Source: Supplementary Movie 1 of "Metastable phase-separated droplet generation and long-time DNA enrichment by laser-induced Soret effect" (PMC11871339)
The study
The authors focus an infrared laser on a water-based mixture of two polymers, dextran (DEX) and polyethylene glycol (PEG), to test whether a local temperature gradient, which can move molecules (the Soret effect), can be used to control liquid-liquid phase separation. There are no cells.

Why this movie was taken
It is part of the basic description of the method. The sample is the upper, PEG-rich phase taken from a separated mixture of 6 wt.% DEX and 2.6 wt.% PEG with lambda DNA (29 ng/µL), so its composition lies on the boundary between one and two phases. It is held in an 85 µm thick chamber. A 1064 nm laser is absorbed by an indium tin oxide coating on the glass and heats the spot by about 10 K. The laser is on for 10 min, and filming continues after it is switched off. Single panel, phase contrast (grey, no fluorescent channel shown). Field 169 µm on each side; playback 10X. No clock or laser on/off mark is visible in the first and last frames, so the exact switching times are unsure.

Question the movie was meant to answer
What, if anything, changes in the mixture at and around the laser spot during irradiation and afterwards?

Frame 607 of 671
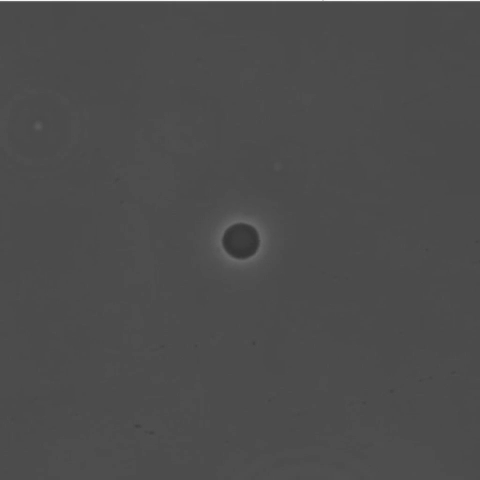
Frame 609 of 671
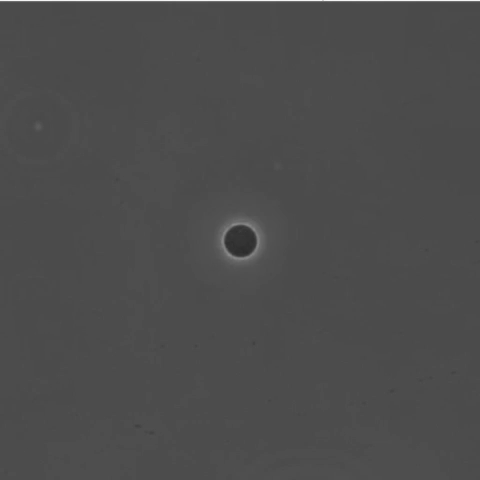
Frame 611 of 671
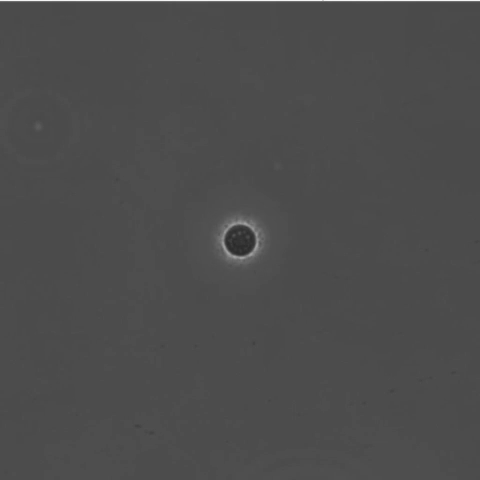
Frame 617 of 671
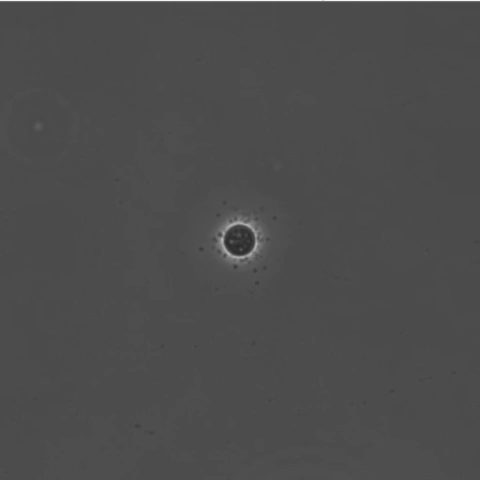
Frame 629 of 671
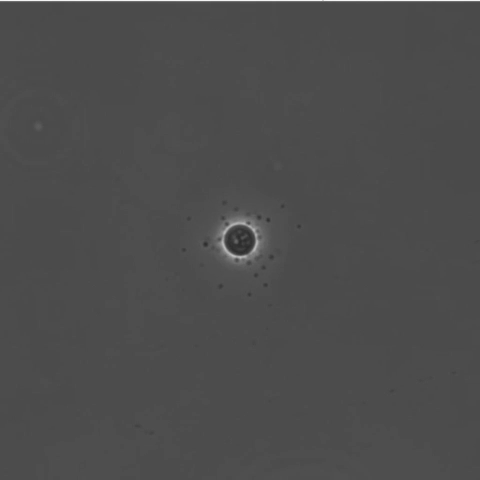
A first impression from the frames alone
Both phases demix again within about three frames of the probable laser switch-off, making a droplet with inclusions inside a ring of satellites. Seen: at frame 607 the droplet and surround look smooth. At 609 the droplet is crisp and still clear. By 611 about ten pale specks fill its interior and dark specks sit just outside the rim. Simultaneous demixing on both sides of an existing interface means both sides became supersaturated at once. Established: heat leaves a chamber this thin far faster than polymers diffuse across a droplet about 12 µm wide. Inference: the warm spot held both phases at compositions stable only when hot, so ending the heating is a local temperature quench that crosses both arms of the phase boundary. If so, heating both builds the droplet by moving polymer and narrows the gap between the two phases. The background predicts changes after irradiation but not this double structure.

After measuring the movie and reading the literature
Switching off heat splits droplet and surroundings
In this recording, within about four seconds of the heating laser probably going off, a polymer droplet fills with tiny pale specks that merge like liquid while small dark droplets appear around it, which suggests that the laser had held both liquids in a state that is unstable once it stops.

What could not be tested comes first: nobody imaged PEG or dextran at fine time steps through the switch-off, so the cause is inference.

A 10 min laser exposure grows a dextran-rich droplet in a PEG-rich liquid. The first reader saw both liquids split again when the laser stops. In this movie that is correct, for its one switch-off. At frame 607 the droplet is soft-edged and plain; at 609 it is crisp and nearly plain; at 611 eleven pale specks lie inside and 24 new dark spots outside, against 0-3 noise-level specks and no new dark spots before. Corner brightness does not change. The pale specks behave as liquid: they merge, one grows large, and between frames 649 and 651 it disappears as the outline shrinks in one step.

Elsewhere the evidence is mixed. Movie 3, without DNA, shows three specks and new satellites, but two droplets fuse at that moment and could trap PEG phase. Movie 5 gives satellites after 4 of 4 long switch-offs and no visible inclusions. Among the paper's stills, Supplementary Fig. 7a shows a DNA-free droplet with pale specks but no evident satellites, Fig. 1d shows satellites with one speck, and Fig. 2a shows satellites without clear specks. So satellites are common, inclusions recur, and the full double structure is clear only here.

The laser seems to bring the two phases closer together: in Movie 5 a spontaneous droplet nearly fades while irradiated. The reader's particular cause, a phase boundary that shifts with 10 K, is less secure. The bulk sample stays clear at 288, 298 and 363 K, and uniform heating by 25 K leaves a dark droplet. Either the spot is hotter than estimated or the gradient itself does the work. I slightly favour the second: dextran gathers, PEG is expelled, and PEG returns within about a second when the gradient ends. The paper's composition data start about 5 min later and cannot decide.

The paper reports satellites and edge sharpening; in the passages read and a word search of the supplement inclusions are not mentioned, though its figures show them. Near-critical SF6 cooled by 0.2 mK does the same on both sides, and vacuoles that grow and pop are known in DNA droplets. It is a new case of a known kind. Its value is the question it puts to a temperature-inert phase diagram or to dextran accumulation as the whole story.

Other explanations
(B) TEMPERATURE QUENCH of a boundary that narrows on heating (about 35%, alone or with A). For: uniform heating lowers droplet contrast and cooling partly restores it (Supp. Fig. 9; authors suggest refractive index). Against: the upper phase stays clear at 288, 298 and 363 K (Supp. Fig. 8), although cooling should cloud it if its boundary shifted; the authors state the diagram does not change; +25 K in bulk leaves an obviously dark droplet (judged by eye) while a nominal +10 K laser spot nearly erases one, unless the true peak is hotter than the depth-averaged estimate. Slow nucleation could hide a small shift in the bulk test.
(C) Out-of-focus satellites above or below the droplet, or optical rings (about 10%). For: one focal plane; rings are seen in Fig. 2a; the epifluorescent DEX image in Supp. Fig. 7a shows no resolved holes, though it is blurred. Against: the specks merge, brighten and vanish in one step with a shrinking outline.
(D) DNA clumps (about 1%). Against: specks in DNA-free Movie 3 and Supp. Fig. 7a; a speck in Fig. 1d, whose sample lists no DNA.
(E) PEG phase trapped by fusion: plausible for Movie 3 (frames 74-76); no fusion at frame 609 here.
(F) Codec, exposure or splice artefact (under 1%): constant corner brightness, continuous later evolution.

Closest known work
Nearest opened: PMC6152101 (passages): near-critical SF6 already split into liquid and vapour is cooled a further 0.2 mK; liquid droplets form inside the vapour and bubbles inside the liquid. Same double structure; differs in being a one-component fluid under uniform cooling in microgravity. What is left as new: the same pattern around one droplet in a water-polymer mixture after a local laser stops, in a mixture said to be temperature-inert. PMC10275875 (passages): vacuoles grow and pop in enzyme-digested DNA droplets; says such inclusions typically follow re-equilibration after bulk changes; same growth and popping, different cause, no outer satellites in the passages read. PMC11871339 (source, opened): satellites reported. PMC12235633 (passages): calls dextran and PEG slightly thermosensitive; theory, no quench. PMC4390863 (search opening only): DNA in dextran droplets, no quench mentioned. Eight searches gave no report of two-sided demixing after a local laser switch-off in DEX/PEG; titles and abstracts of open papers only.

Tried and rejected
Exposure and splice: rejected. First detector was too loose: 2-3 'pale' and about 13 'dark' hits before switch-off; replaced by a stricter one with a baseline. DNA clumps: rejected. Volume loss as a measure of expelled PEG: dropped, since a fixed threshold confuses sharpening with shrinkage. Radial position of first specks to decide between heat loss and PEG return: inconclusive (2 s sampling, mask excludes the rim). Kinetics in seconds for Movies 3 and 5: not done, frame rate not given. Not runnable: composition, slow ramp, phase boundary near 308 K.

